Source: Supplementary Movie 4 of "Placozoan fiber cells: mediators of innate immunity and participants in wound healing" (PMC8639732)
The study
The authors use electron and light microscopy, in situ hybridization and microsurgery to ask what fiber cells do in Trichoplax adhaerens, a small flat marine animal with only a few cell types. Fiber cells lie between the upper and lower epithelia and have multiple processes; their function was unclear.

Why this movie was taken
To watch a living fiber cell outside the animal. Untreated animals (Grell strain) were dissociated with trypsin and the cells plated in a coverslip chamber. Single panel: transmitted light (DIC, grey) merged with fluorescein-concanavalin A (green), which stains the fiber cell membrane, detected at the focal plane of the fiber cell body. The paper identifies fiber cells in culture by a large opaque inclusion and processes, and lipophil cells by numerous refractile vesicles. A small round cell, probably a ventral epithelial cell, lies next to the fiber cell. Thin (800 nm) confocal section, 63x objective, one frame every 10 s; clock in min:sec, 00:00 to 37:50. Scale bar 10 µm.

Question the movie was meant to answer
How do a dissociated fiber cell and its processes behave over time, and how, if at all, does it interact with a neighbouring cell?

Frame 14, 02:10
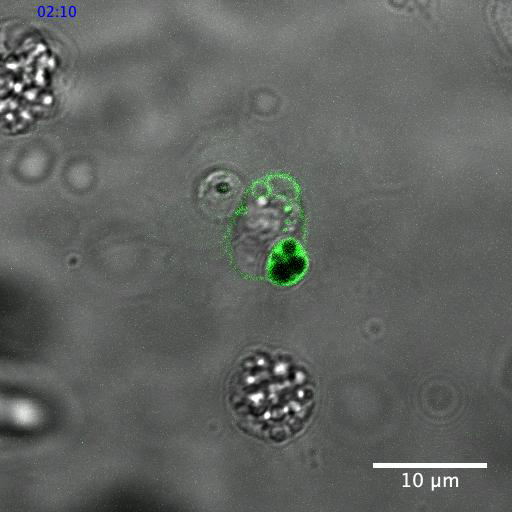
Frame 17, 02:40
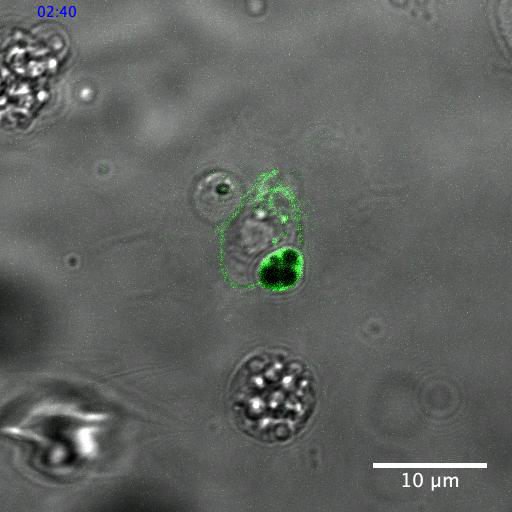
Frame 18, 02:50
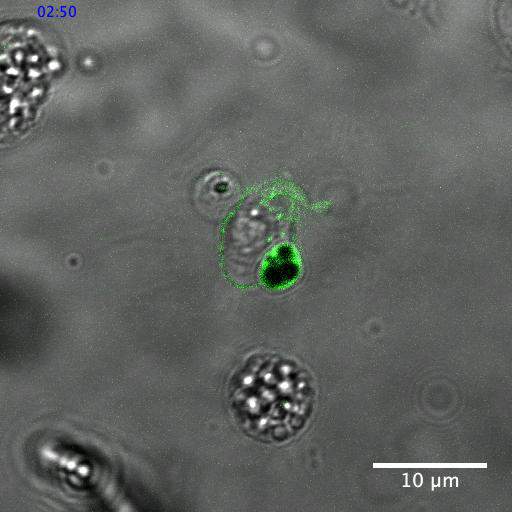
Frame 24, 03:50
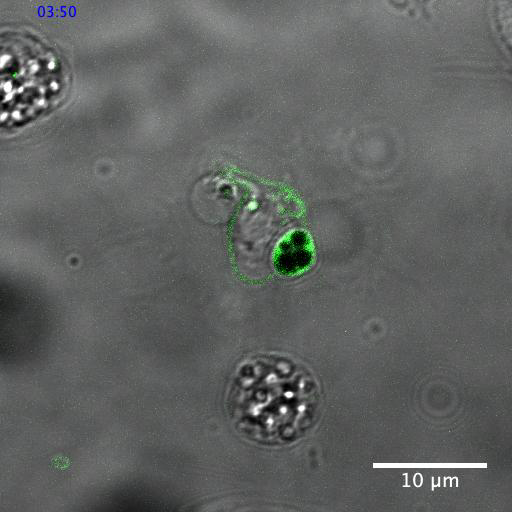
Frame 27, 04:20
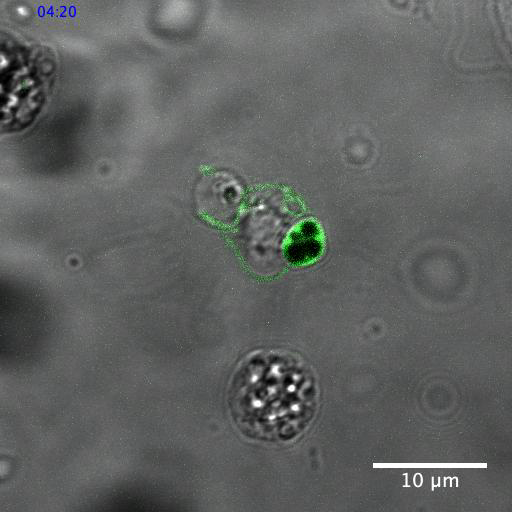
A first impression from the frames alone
The fiber cell releases its neighbour repeatedly, then holds the same cell after one fast wrap. Frames: a process crosses the neighbour at 01:40, arms flank it at 03:10-04:20, all withdraw, and a gap separates the cells from about 05:50. At 11:20-12:00 a wrap closes in this plane within about a minute and persists to 37:50. Established: phagocytosis in other cells usually depends on receptor engagement and actin, and cups can stall. Inference: capture may need a contact threshold, a change in the neighbour, or a particular fiber cell orientation. A switch from reversible to lasting grip on one target is more informative than engulfment alone.

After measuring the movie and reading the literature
Arms come and go before cell is captured
In the one cell pair filmed, a Trichoplax fiber cell's arms partly surrounded a neighbour and left the imaged plane in two bouts, then about six minutes later wrapped the same neighbour and kept it; whether it was ever truly let go is unknown.

This rests on one fiber cell and one neighbour (1 of 1 pair). The tests the claim most needs, three-dimensional imaging and more pairs, cannot be run on this movie.

Fiber cells are the branched cells between the two epithelia of Trichoplax, and the source paper shows they act like macrophages. The claim is that one lets its neighbour go repeatedly, then keeps it.

The in-plane sequence is real. Stained membrane covers 58% of the neighbour's circumference at 01:40 and 81% at 03:10, then falls to about 25% at 04:50-06:40 and 15% at 07:30-10:10. Arms return at 10:20, and coverage goes from 69% to 100% between 11:50 and 12:00. Unstained controls score essentially zero, and other thresholds agree. Before closure the neighbour stays put; afterwards it moves with the fiber cell.

Several measurements cut the other way. The measured ring is not complete to the end: it averages 55-85% later on, mostly because the side facing the fiber cell body no longer scores and the stain is dim. Focus drifted during the capture and was reset near 25:00 and 35:00, and the green dimmed during the arm-free interval. Neither explains the whole change: coverage had already fallen before most of the drift, rose when the stain was dimmest, and the wrap is present after both resets.

'Release' is not shown. The gap is intermittent and at most about 0.6-0.8 um, and blurred arms lie on or beside the neighbour outside the thin section at about 07:10-08:50. The refuting condition, a process that stayed around the neighbour, is neither met nor excluded.

No cause is tested. A simple in-plane threshold fits poorly, because 81% failed while about 70% preceded capture. Granule darkening is confounded with focus. The inclusion crosses the body as the wrap closes, a single coincidence.

The authors already report palpation, a period of contact, then embrace and fusion, and concede that full enclosure is uncertain. I found no mention of withdrawal, but the one supplementary figure of this experiment, Fig. S1, could not be displayed. Failed attempts before success are known: Dictyostelium releases budded yeast and succeeds on a later attempt, and 40% of zebrafish microglial cups abort.

The best reading is ordinary phagocytosis with incomplete attempts. What is left as new is the timing and coverage in one placozoan pair.

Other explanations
1) One continuous three-dimensional engagement cut into apparent 'release' and 'capture' by an 800 nm slice: about 30%. For: blurred arms near the neighbour in frames 44-54, sub-micron intermittent gap, focus drift and dimming. Against: in-plane coverage was lost in frames 30-41 with little drift; the neighbour was carried along only after closure.
2) Pure focus artefact, wrap always present: under 5%. Against: at similar focal settings the ring is largely covered in frames 152-165 but not in 30-41.
The next two are possible causes of the change, not exclusive of the above:
3) The neighbour changed (dying, eat-me signals): about 20%. For: granule darkens by frame 33, before most drift; cell is rounded. Against: granule is small and pale again after refocusing; no death marker.
4) The fiber cell had to turn: about 15%. For: its inclusion protrudes on the far side in frames 42-62 and passes across the body in frames 64-80 as the wrap closes. Against: the failed bouts at 01:40-04:20 also had the inclusion on the side away from the neighbour, one coincidence only, confounded with focus.

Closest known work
Nearest: PMC3022777 (opened), Dictyostelium and budded yeast: two unsuccessful encounters with release, then a second attempt on the first particle succeeds. Same: failed then successful grip on one target by one cell. Differs: amoeba, hourglass-shaped yeast, actin imaged.
PMC9674339 (opened): zebrafish microglia, almost 60% of phagocytic cups close and 40% abort, including cups that release the target; cites earlier work that aborts do not track obvious target features. Differs: vertebrate, many events, volumetric imaging.
PMC8639732 (source, passages read): same movie; contact, then embrace and fusion; no release found.
PMC7262594 (opened): Drosophila macrophage engulfment modes; no abort-then-success in passages read.
PMC2991294 (abstract only): model of cup shape.
Left as new: only the timing and in-plane coverage for one placozoan pair.

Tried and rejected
Pure focus artefact: rejected by the focus proxy and by the wrap being present after both resets. Stain dimming as sole cause: rejected, coverage rises when the green is dimmest. Simple in-plane coverage threshold: not supported. Granule darkening as target death: unsafe, partly reverses on refocusing, and the automatic tracker starts off target and appears to switch objects after about frame 93. Spliced or repeated frames: frame differences 6.1-9.8, no outliers. Grey-level score for out-of-plane arms: dominated by drifting debris, so that point rests on images alone.

